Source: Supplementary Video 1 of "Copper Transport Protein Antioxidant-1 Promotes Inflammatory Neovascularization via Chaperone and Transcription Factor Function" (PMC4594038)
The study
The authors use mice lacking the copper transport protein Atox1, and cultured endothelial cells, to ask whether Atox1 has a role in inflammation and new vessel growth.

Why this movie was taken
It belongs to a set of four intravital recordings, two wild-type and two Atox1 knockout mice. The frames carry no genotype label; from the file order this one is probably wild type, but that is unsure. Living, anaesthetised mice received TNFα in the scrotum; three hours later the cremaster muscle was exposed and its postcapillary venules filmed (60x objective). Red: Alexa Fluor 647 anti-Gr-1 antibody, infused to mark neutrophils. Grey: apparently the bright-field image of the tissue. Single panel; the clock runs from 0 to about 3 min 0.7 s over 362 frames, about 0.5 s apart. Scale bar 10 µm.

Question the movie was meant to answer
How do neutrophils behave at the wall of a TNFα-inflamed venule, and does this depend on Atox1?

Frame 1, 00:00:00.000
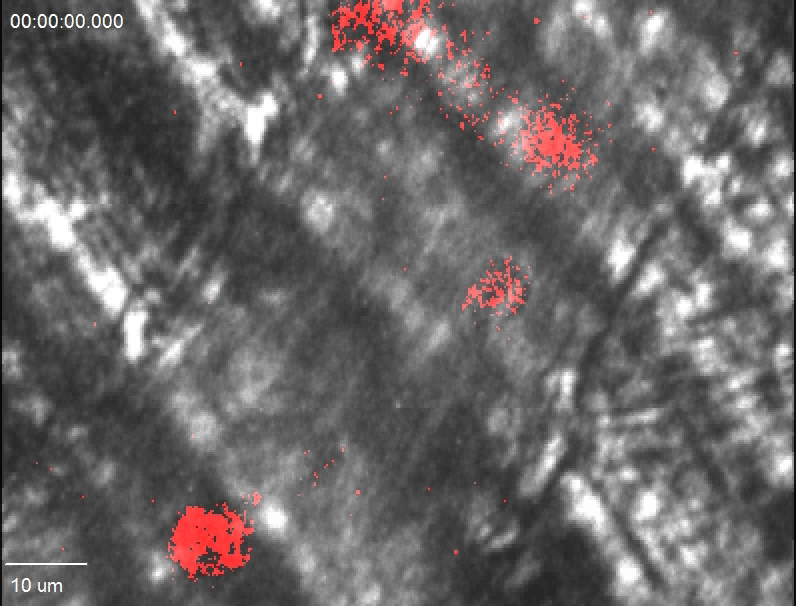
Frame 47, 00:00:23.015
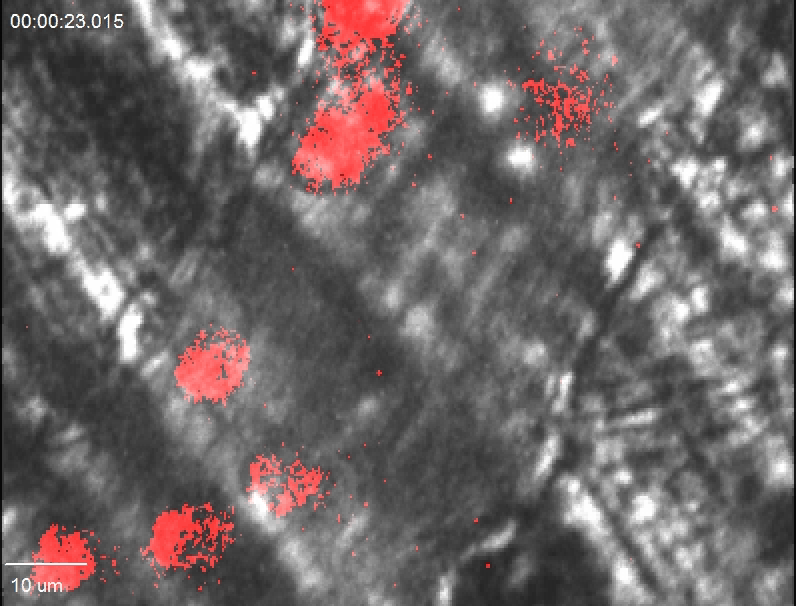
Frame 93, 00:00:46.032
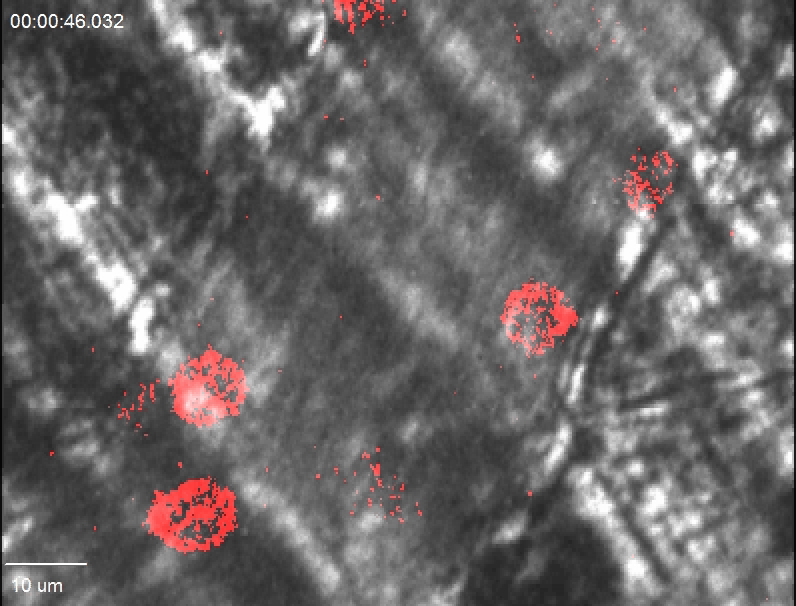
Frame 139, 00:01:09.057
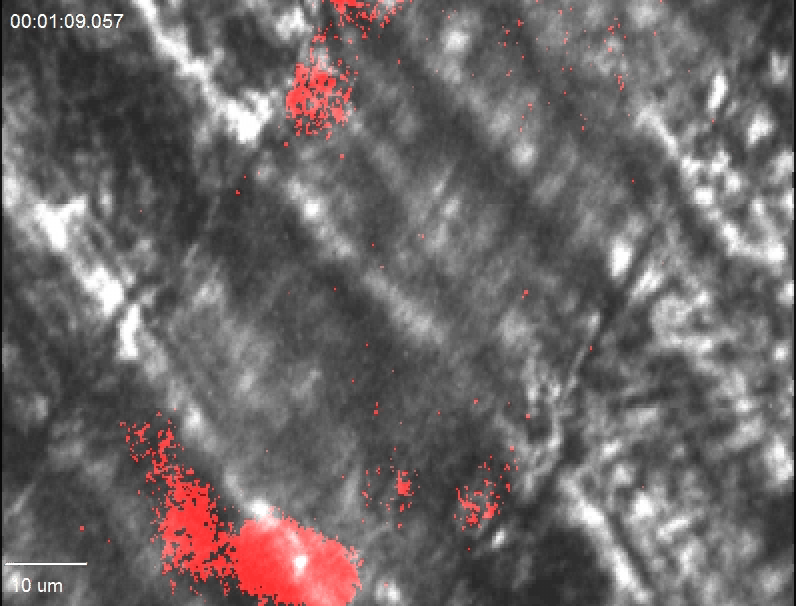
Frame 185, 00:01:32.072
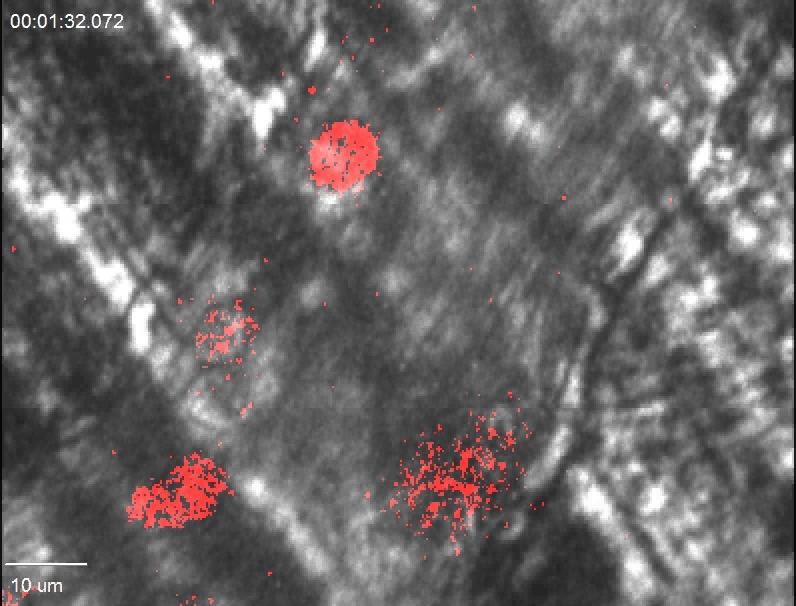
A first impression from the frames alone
The held neutrophil appears to crawl slowly and obliquely to flow instead of being fixed. Seen: across the whole movie the Gr-1-positive cell at this site shifts by about 10 µm, while nearby tissue landmarks return to nearly the same place. The shift is spread fairly evenly over 0-180 s (about 3 µm/min). Its direction is clearly turned away from the path of the rolling cells, by very roughly 45 degrees. After each fade the label reappears on the same course. Known: after arrest, neutrophils crawl in the lumen using Mac-1 on ICAM-1, and need not follow flow. Inference: one crawling cell fits better than a stationary cell or a series of replacements. The short-interval notes scored this cell as stationary, so a 30 s adhesion criterion would hide the behaviour.

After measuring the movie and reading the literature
Held neutrophil slowly crawls across the blood flow
One white blood cell that seems stuck to the wall of an inflamed vein creeps about 3 µm per minute, at first almost straight across the path of the cells rolling past; the paper's own figure shows that this movie is from a mouse lacking Atox1, not a normal mouse.

One neutrophil that looks parked at the wall of this TNFα-inflamed venule is moving. Three limits come first: depth and adhesion molecules cannot be tested in these files, cell identity through contacts is inferred, and the no-jump test failed at 2 of 6 fades.

After registering each frame on three muscle areas (agreeing within 6 px), the cell travels about 11 µm in three minutes at 3.3 µm/min, from 231 of 362 frames. A landmark beside it stays within 0.25 µm of the others, so drift does not explain it.

Its direction differs from that of the rolling cells (+32°, 12 linked; +35°, 4 nearby; 3.7 µm/s). In the first 30 s the held cell heads -58° (95% interval -73 to -35), almost straight across. To frame 257 it moves 6.7 µm across and 2.3 µm along flow. It nearly stops in frames 201-256, and in the last 40 s heads +19°, close to the flow, with neighbours often in contact. The first reader's 45° holds as an average; the even, fixed course does not.

Across the first four fades the position changes by 0.5-0.8 µm, about what slow motion and tracking noise give. The longest fade is a focus change: a pattern learned on only five frames of other fades recognises it with AUC 0.98-1.00 in four tissue areas, against a median of 0.49 for sham fades. Later, 1.55 and 1.8 µm steps coincide with contacts, so a push or swap is possible. The cell also moves faster in contact frames (5.5 against 3.4 µm/min), though most travel is in quiet frames. Crawling inside the vessel is inferred from seconds-long contact with rollers.

All three other movies contain slowly displaced label. A cross-flow course appears in 1 of 2 tracks in Video 2 and 1 of 13 in Video 4; flow direction was not testable in Video 3.

The source paper scores adhesion, detachment, rolling influx and velocity; I found no crawling measure. Its Figure 4 corrects the background: the Atox1 KO row is this movie, and the held cell is in all four images without its own arrow; the WT row is Video 3. This is therefore a cell in a knockout venule.

The behaviour is known. In mouse venules neutrophils crawl at about 10 µm/min, mostly with or perpendicular to flow (PMC4007766), and TNF-stimulated cremaster venules support crawling (PMC6303217). What is left is one slow example in an Atox1 knockout, without any genotype test. The finding is real and ordinary.

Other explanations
1. Replacement by another cell at a fade or collision: about 20%, almost all after frame 257. For: 1.55 and 1.8 µm steps at 258-266 and 340-353 with other cells in contact. Against: small jumps at the 4 earlier fades.
2. Tissue or stage drift: under 3%. No matching landmark trend; neighbouring landmark within 0.25 µm.
3. Passive creep or peeling by flow: about 5% as the main cause. Against: 6.7 µm across and 2.3 µm along flow to frame 257. It may contribute to the late downstream part.
4. Pushing by passing cells: about 10% as the main cause, a likely contribution late. For: faster in contact frames (5.5 against 3.4 µm/min). Against: 7.5 of 11.75 µm of smoothed vertical travel was in frames without contact.
5. Cell under or outside the endothelium: about 10%. Roller contact argues against it, but a 2D projection cannot settle depth.
Rivals overlap, so these do not sum to one.

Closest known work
Nearest, opened: PMC4007766 (passages): neutrophils in living mouse venules by confocal microscopy; crawling 10.4 µm/min in WT, 6.3 in ICAM-2 KO; net crawling mostly with or perpendicular to flow, few against. Same: slow luminal crawling, including perpendicular. Differs: ICAM-2/Mac-1, faster, no Atox1. It calls a cell stationary if displaced under about 5 µm; this cell exceeds that. Left as new: only that one such cell is in an Atox1 KO venule and is not described as crawling in the source paper.
PMC6303217 (opened, passages): TNF-stimulated cremaster; CXCL1 supports adhesion and intraluminal crawling; no Atox1.
PMC10503216 (opened, passages): crawling with or against flow on cultured endothelium, ICAM-2 dependent.
PMC3603207, PMC5666844 (abstracts in search only): chemokine-induced crawling in mice.
PMC2118150 (Phillipson 2006): not available, so not read.
The one Atox1 search returned only the source paper on Atox1.

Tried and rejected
Connected-component tracking scattered by about 6 px and lost the cell among neighbours; replaced by disc-template tracking, whose path is constrained to be continuous, so jumps were measured only between isolated frames either side. A single sharpness index and the image shift showed no link to fades (r = -0.05 and 0.13); the bright-field pattern test did. Whole-field label loss rejected: other label stays at about 15,000-21,000 px in the long fade. Roller linking in Videos 2-4 found only 1 track. Video 2 frames 70-72 and 74 are shifted or refocused fields, so the apparent jump there is not cell motion. Not run because no calls were left: landmark-agreement check in Videos 2-4, hand-checked cell counts there, and a last search on secondary capture.

